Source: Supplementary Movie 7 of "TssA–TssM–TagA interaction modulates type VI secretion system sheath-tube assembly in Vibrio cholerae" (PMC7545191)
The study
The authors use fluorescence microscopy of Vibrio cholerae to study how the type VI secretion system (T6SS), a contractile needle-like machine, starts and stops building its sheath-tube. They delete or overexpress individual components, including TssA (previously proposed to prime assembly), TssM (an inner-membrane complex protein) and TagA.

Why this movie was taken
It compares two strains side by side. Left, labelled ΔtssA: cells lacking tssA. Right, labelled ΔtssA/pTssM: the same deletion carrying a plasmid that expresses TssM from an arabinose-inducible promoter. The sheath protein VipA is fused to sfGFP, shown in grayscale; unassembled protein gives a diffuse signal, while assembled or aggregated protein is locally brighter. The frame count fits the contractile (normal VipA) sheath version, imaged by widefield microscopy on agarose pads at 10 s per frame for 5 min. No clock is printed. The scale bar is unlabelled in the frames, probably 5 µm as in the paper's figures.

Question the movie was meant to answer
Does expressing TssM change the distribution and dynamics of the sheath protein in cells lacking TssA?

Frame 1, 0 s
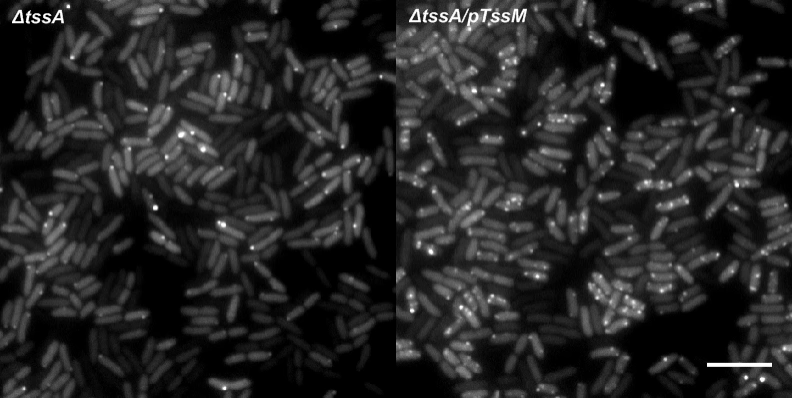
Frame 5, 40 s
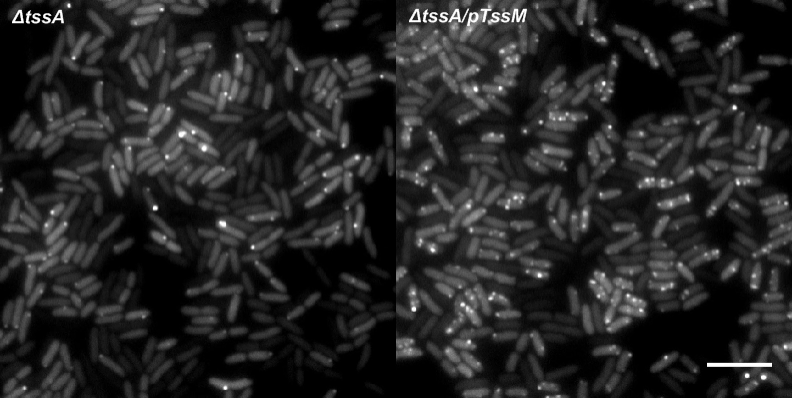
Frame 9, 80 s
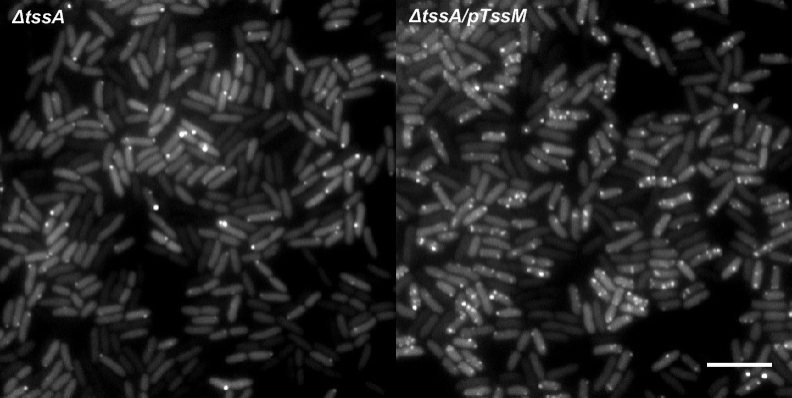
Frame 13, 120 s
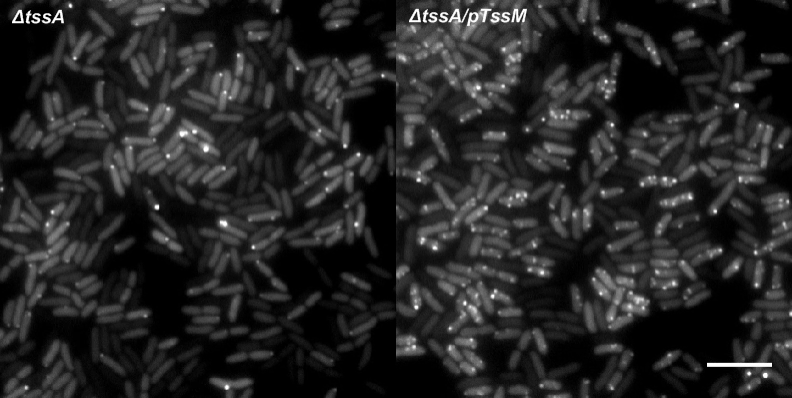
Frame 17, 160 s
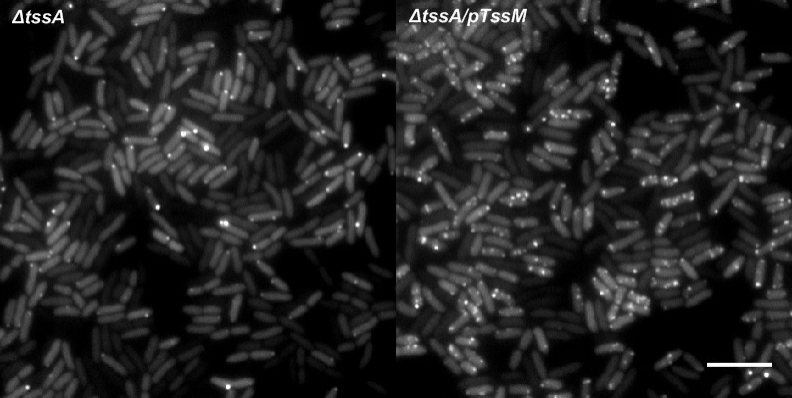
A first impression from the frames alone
TssM rescues sheath starting without rescuing fast growth. Seen: TssM-expressing cells start many more VipA assemblies than ΔtssA cells, yet the clearest sheath takes about 80 s to cross the cell, roughly 2-4 nm per second at the probable scale. Established: reported growth is about 23 nm per second in wild type and about 3 nm per second in ΔtssA. Inference: the two jobs of TssA come apart. An excess membrane anchor can replace its help in initiation, but not its help in adding subunits at the distal end. An alternative is that many simultaneous starts share out the VipA/VipB or Hcp pool, so growth is slow because substrate is limited.

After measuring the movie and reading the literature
TssM restores sheath starts, not fast sheath growth
In one movie of cholera bacteria lacking the helper protein TssA, extra TssM brings back many secretion-sheath starts, but the sheaths lengthen several times more slowly than in normal cells, and extra TssM is not linked to slow growth in cells that have TssA.

A type VI sheath starts at the cell envelope and lengthens at its far end. In published work TssA helps it start and rides on the growing tip. The first reader proposed that excess TssM replaces the first function only.

The named sheath is real. A side-wall focus, already faint in frame 1, lengthens from about 250 to 550 nm by 80 s, with one end nearly fixed and the other moving at 4-5 nm/s. It stays extended for about 40 s, then shortens onto the starting wall.

One detector was then applied to all panels. ΔtssA/pTssM gave 79 assemblies against 2 in ΔtssA beside it. The contrast shrinks at a lenient threshold, 140 against 16, but keeps its direction. The median rise was 60 s, compared with 30 s for 221 parental assemblies. Fifteen resolvable events grew at 2.9 nm/s, against at least 11.6 nm/s in 78 parental ones. With equal 19-frame windows and three thresholds, ΔtssA/pTssM took 50 s in all six runs and parental 20-30 s; five runs were significant, and the sixth, with seven events, was not.

The controls are uneven. ΔtssM/pTssM, which keeps TssA, rose in 20-30 s (44 events), so TssM from this plasmid need not slow growth, although its dose may differ. ΔtssAΔtagA looked slow at first (60 s, 14 events), but this fails at a lenient threshold and a second measure ranked it fast; I count it as inconclusive. ΔtssA alone gave too few events to measure.

Sharing of a limited subunit pool is disfavoured, not excluded. Rise time does not correlate with nearby foci, and sheaths with few neighbours are still slow. But the six most crowded events were slower (75 s), diffuse signal is lower than in parental, and Hcp is invisible.

The source paper reports the restored starts and absent killing and calls the sheaths wild-type-like. Fig. 5 counts assemblies; Figs 2, 4 and 6 give no speed; Supplementary Fig. 4c follows one sheath from 30 to 130 s without a rate. Slow growth without TssA is known: 3 against 23 nm/s.

Slow growth after restored starts is therefore seen, in one movie. That lost TssA causes it, at the tip, is inferred. What is new is a modest extension of a known effect. Imaging at 1-2 s, with contractile parental/pTssM and extra subunits, would test it.

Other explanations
1. TssM excess itself slows growth. Against: ΔtssM/pTssM is fast, 20-30 s in all runs (44 events). It has no chromosomal tssM, so its TssM dose may differ, and contractile parental/pTssM was not available. About 7%.
2. Many starts share a limited VipA/VipB or Hcp pool. For: EV1 of PMC6745524 gives 48 nm/s in ΔtssE, which makes very few sheaths; in ΔtssA/pTssM sheaths with three or more nearby foci take 75 s (only 6 events) against 60 s with 0-1 (53); diffuse signal is lower than in parental (61 against 74, though display scaling differs); sheath signal is also lower (626 against 848). Against: no overall correlation with nearby foci (rho 0.09, p=0.44, n=79); weak correlation with diffuse VipA has the wrong sign (rho 0.22, p=0.05); sheaths with few neighbours are still slow; parental cells have the same median neighbouring foci (1) and are fast; published ΔtssA has few sheaths and is slow. Hcp unseen. About 12%.
3. Poorly built starts (baseplate or anchor) grow slowly, with no tip defect. VipA alone cannot separate this; about 10%, and it overlaps with lost TssA as the cause.
4. Dimness, sampling window, drift or bleaching. Tested by registration, normalisation, signal matching and equal windows; gap persists. Under 5%.

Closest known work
PMC6745524 (opened by passages) is nearest: V. cholerae sheath speed 23 nm/s wild type, 3 nm/s ΔtssA, 13 ΔtagA, 48 ΔtssE; TssA rides the distal end and raises speed and frequency; P. aeruginosa TssA1 affects starts with little effect on speed. Same: slow growth without TssA, two functions. Left as new: measured speed when starts are restored by TssM, and fast growth in ΔtssM/pTssM.
PMC7545191 (source, opened by passages): rescue of starts by TssM; no speed found.
PMC5511345, PMC7896307, PMC11106082: abstracts in search results only, not opened; distal-end growth, stabilisation and docking.

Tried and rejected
First detector found cell bodies and missed the named sheath; discarded. DoG focus counts do not separate static from dynamic spots; not used for starts. Largest single-frame gain was noisy and gave a contrary ranking for ΔtssAΔtagA. ΔtssAΔtagA as decisive support was withdrawn after a check. A fold value for starts was withdrawn because it varies with threshold. Multi-frame shortening of the named sheath was not pursued; parental kymographs also step.

